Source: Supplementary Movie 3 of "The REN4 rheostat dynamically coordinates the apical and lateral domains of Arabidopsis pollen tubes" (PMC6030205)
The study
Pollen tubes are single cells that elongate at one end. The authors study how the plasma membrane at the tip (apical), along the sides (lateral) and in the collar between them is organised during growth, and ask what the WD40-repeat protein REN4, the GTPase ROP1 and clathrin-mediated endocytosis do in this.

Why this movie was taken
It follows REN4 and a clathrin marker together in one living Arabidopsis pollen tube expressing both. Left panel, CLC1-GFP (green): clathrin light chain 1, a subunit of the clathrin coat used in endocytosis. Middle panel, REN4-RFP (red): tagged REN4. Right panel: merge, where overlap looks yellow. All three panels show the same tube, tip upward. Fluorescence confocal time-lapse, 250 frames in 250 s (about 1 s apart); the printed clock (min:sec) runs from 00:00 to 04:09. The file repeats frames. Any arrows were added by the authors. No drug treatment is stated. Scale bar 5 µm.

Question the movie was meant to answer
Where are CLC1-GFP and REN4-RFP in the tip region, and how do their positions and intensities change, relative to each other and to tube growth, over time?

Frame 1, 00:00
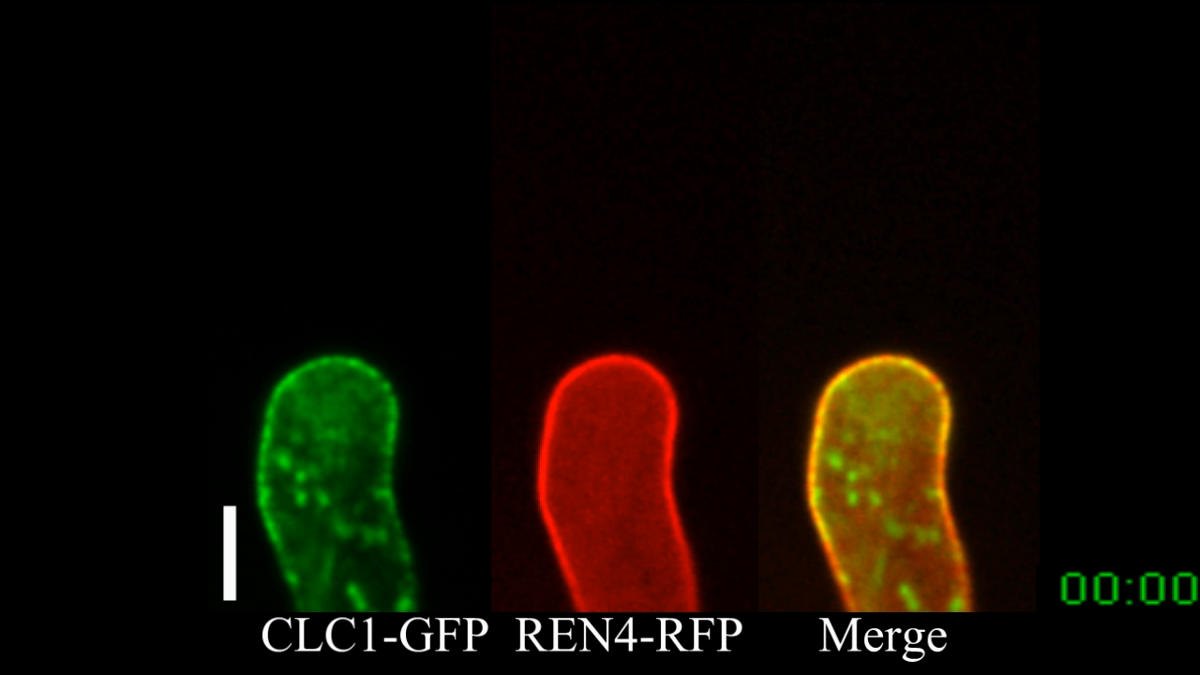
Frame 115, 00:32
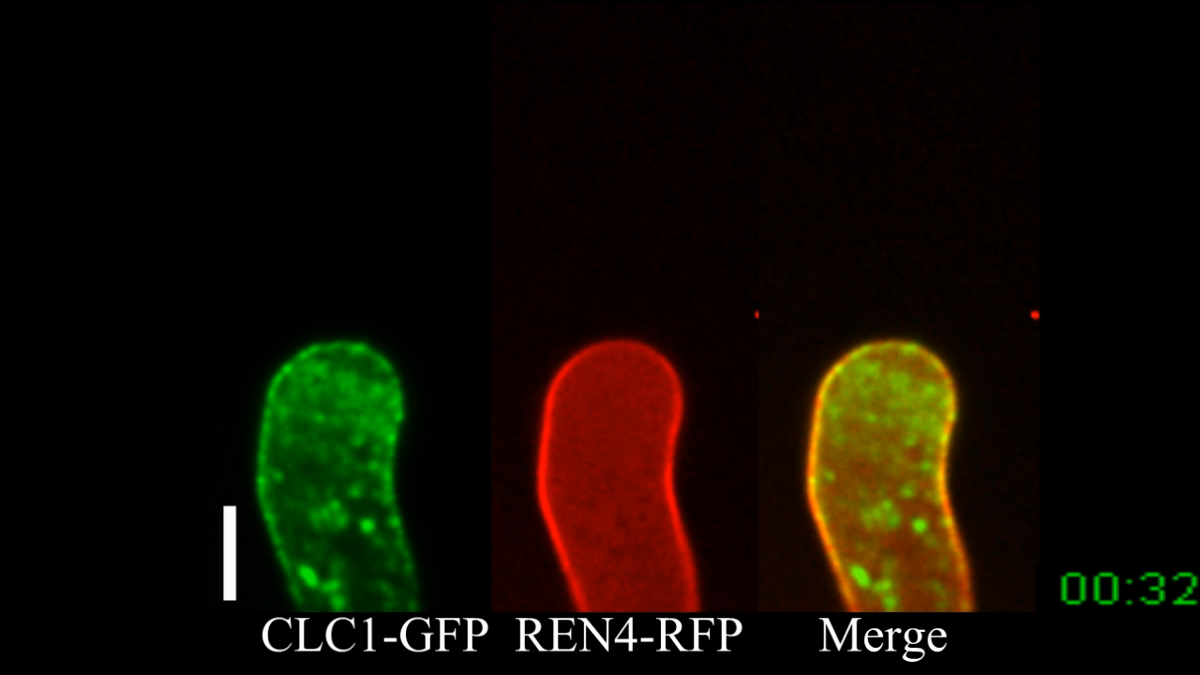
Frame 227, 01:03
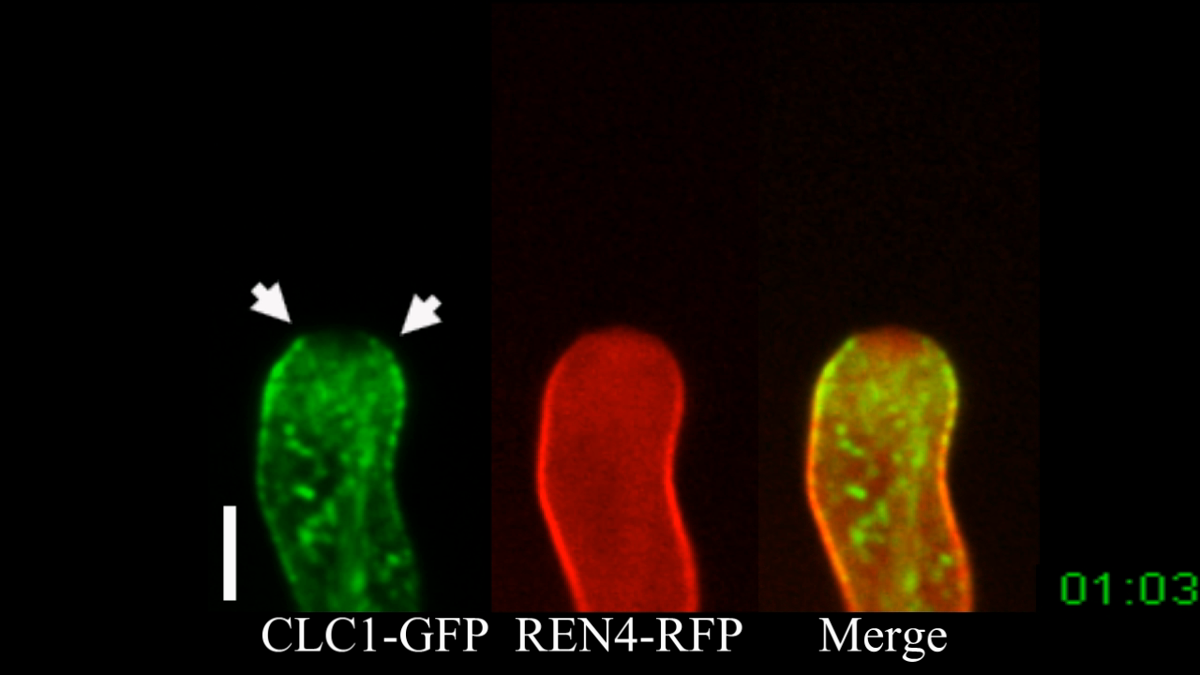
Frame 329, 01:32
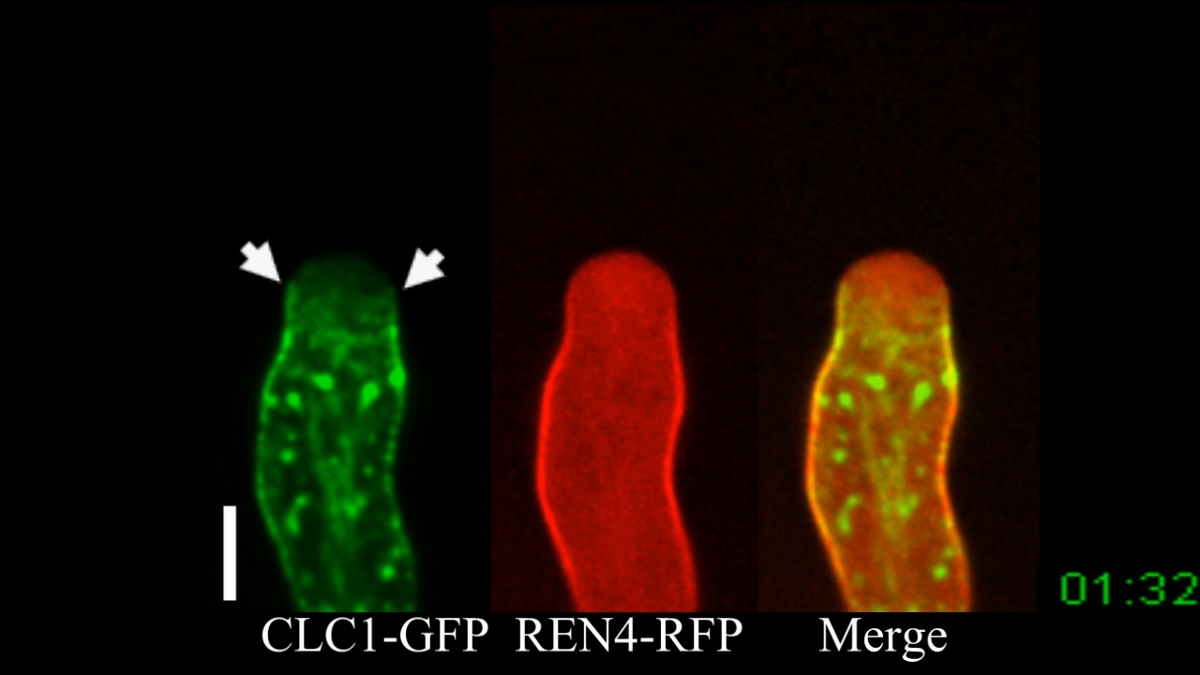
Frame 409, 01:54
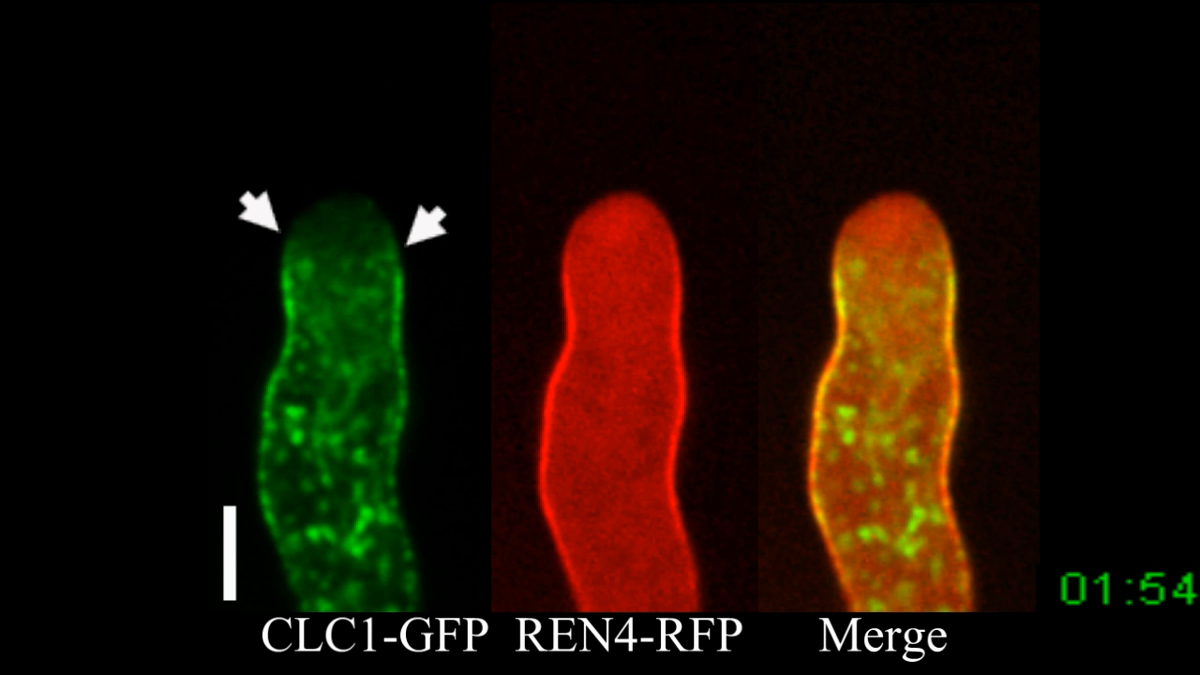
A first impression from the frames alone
REN4 loss from the apex predicts the growth burst by tens of seconds, with clathrin loss in between. Seen: the REN4 rim over the dome fades from about 00:24 and is at cytosolic level by about 00:40; a gap in CLC1 opens at the pole from about 00:45 and widens at 00:50 to 01:03; rapid extension is clear only by 01:11. REN4 is lost while the tip is nearly still, so growth-driven dilution is a poor explanation. Inference: release of REN4 may lift a brake on the apex, after which coats are lost or outpaced by secretion, and the wall yields last. There is only one burst, so the order could be coincidental.

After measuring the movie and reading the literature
REN4 leaves the tip before growth restarts
In three filmed restarts of pollen-tube growth the protein REN4 had left the membrane at the tip before growth sped up, but in the two finely timed tubes it also dipped briefly 16 times with no restart, and the source paper already reports the main link.

Two things come first. Nothing here manipulates REN4 at the apex, so the proposed brake is untested; and the one filmed tube lacking normal REN4 (ren4-1, Movie 5) still shows two episodes of faster growth, weaker than in wild type. REN4 release is therefore unlikely to be necessary for a restart.

The reader's observation itself stands. In this tube REN4 covers the dome during slow growth and then leaves from the pole outward: half gone at 26 s, 90% at 38 s, while flanks keep their signal. The tip moves about 0.1 µm meanwhile (0.25 µm by the green edge). Clathrin still outlines the dome sharply, so focus is not the cause and dilution by extension is excluded. Clathrin at the pole is half gone at 57 s and growth breaks upward at 60.5 s. REN4 leads by 34 s; clathrin follows REN4 and leads growth by 4 s or not at all, depending on how onset is defined. A second clathrin tube in Supplementary Fig. 6b shows a partial fall before growth steepens.

REN4 loss precedes acceleration in 3 of 3 filmed restarts, from three tubes: also in Movie 1, by a minute or so with 10 s sampling, and in Movie 2, by about 12-17 s. The lead is thus variable, and "tens of seconds" is too precise.

Prediction fails in the other direction. During arrest REN4 pulses on and off the apex, every 8 s here and every 8-14 s in Movie 2. Of 17 brief dips in the two tubes, 16 were not followed by a burst within 20 s. This meets the reader's own refuting condition for brief losses. Only lasting loss went with a restart, a rule found after the fact from two finely timed events and with a small margin in Movie 2. The tube also crept at 1.4 µm/min with REN4 present and nearly stopped as it left, opposite to a lifted brake. I infer that REN4 reports an upstream change of tip state, perhaps ROP1 or calcium.

The paper already states that REN4 exclusion is followed by rapid growth and that both proteins leave just before it, and plots this movie in Fig. 5d and Movie 1 in Fig. 1f. What remains is timing, the order in one tube, and the failed brief dips. Arrest-phase calcium spikes are known; a link to REN4 pulses is untested.

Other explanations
1. Common upstream state (ROP1, calcium or secretion) sets both REN4 and growth. For: REN4 and CRIB4 pulses are coupled in Movie 2 (peak correlation 0.81, CRIB4 lag within 1-2 s; sampling and fast detrending too coarse to be sure which leads); 16 of 17 brief dips without burst; growth episodes persist in ren4-1 (1 tube). Against: CRIB4 is still about 2 at 225-235 s, after REN4 has gone. Probability 0.65, compatible with the order stated above.
2. Dilution by secretion balanced by endocytosis without extension. For: not directly measured. Against: CLC1 on the same membrane keeps its intensity at 24-40 s (but coats turn over, so this is weak); cytosolic REN4 rises. Probability 0.15.
3. Coincidence of order. Against: 3 of 3. Only three events. Probability 0.07.
4. Focus, bleaching, display. Against: controls above. Probability 0.03.

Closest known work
PMC6030205 (source, opened): same main result, REN4 and CLC1 leave the apex just before fast growth, with a plot of this movie. Left as new: lead times, the stated REN4-then-CLC1 order (1 tube) and the 16 of 17 brief dips without a burst (2 tubes).
PMC5853864 (opened): Arabidopsis tubes show tip calcium spikes on growth arrest (period 17.2 ± 5.0 s, starting fast and slowing). Same: fast pulsing in non-growing phases. Differs: no REN4, ROP1 or clathrin.
PMC9175011, PMC6092427, PMC5293803, PMC7573165: abstracts only; none reports REN4 timing there. Three searches, open papers only.

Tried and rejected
A fixed-threshold rim measure gave a false late loss at 200-250 s; replaced, and the recovery matches the images. Bright-rim bias on the edge: five edges tested. Shuffled frames or focus for the pulses: neighbouring CLC1 frames correlate at about 0.9, width steady. The claim in my first draft that clathrin loss and acceleration are simultaneous rested on smoothed speed; the unsmoothed break puts clathrin half-loss 4 s ahead, and both are now given. Movie 1's apparent 0.5 µm retraction at 6:00-6:40 may be a threshold effect and is not claimed; it also makes the growth onset there uncertain. Movies 4 and 5: speed is vertical only and Movie 5 grows partly sideways, so its rates are underestimates.

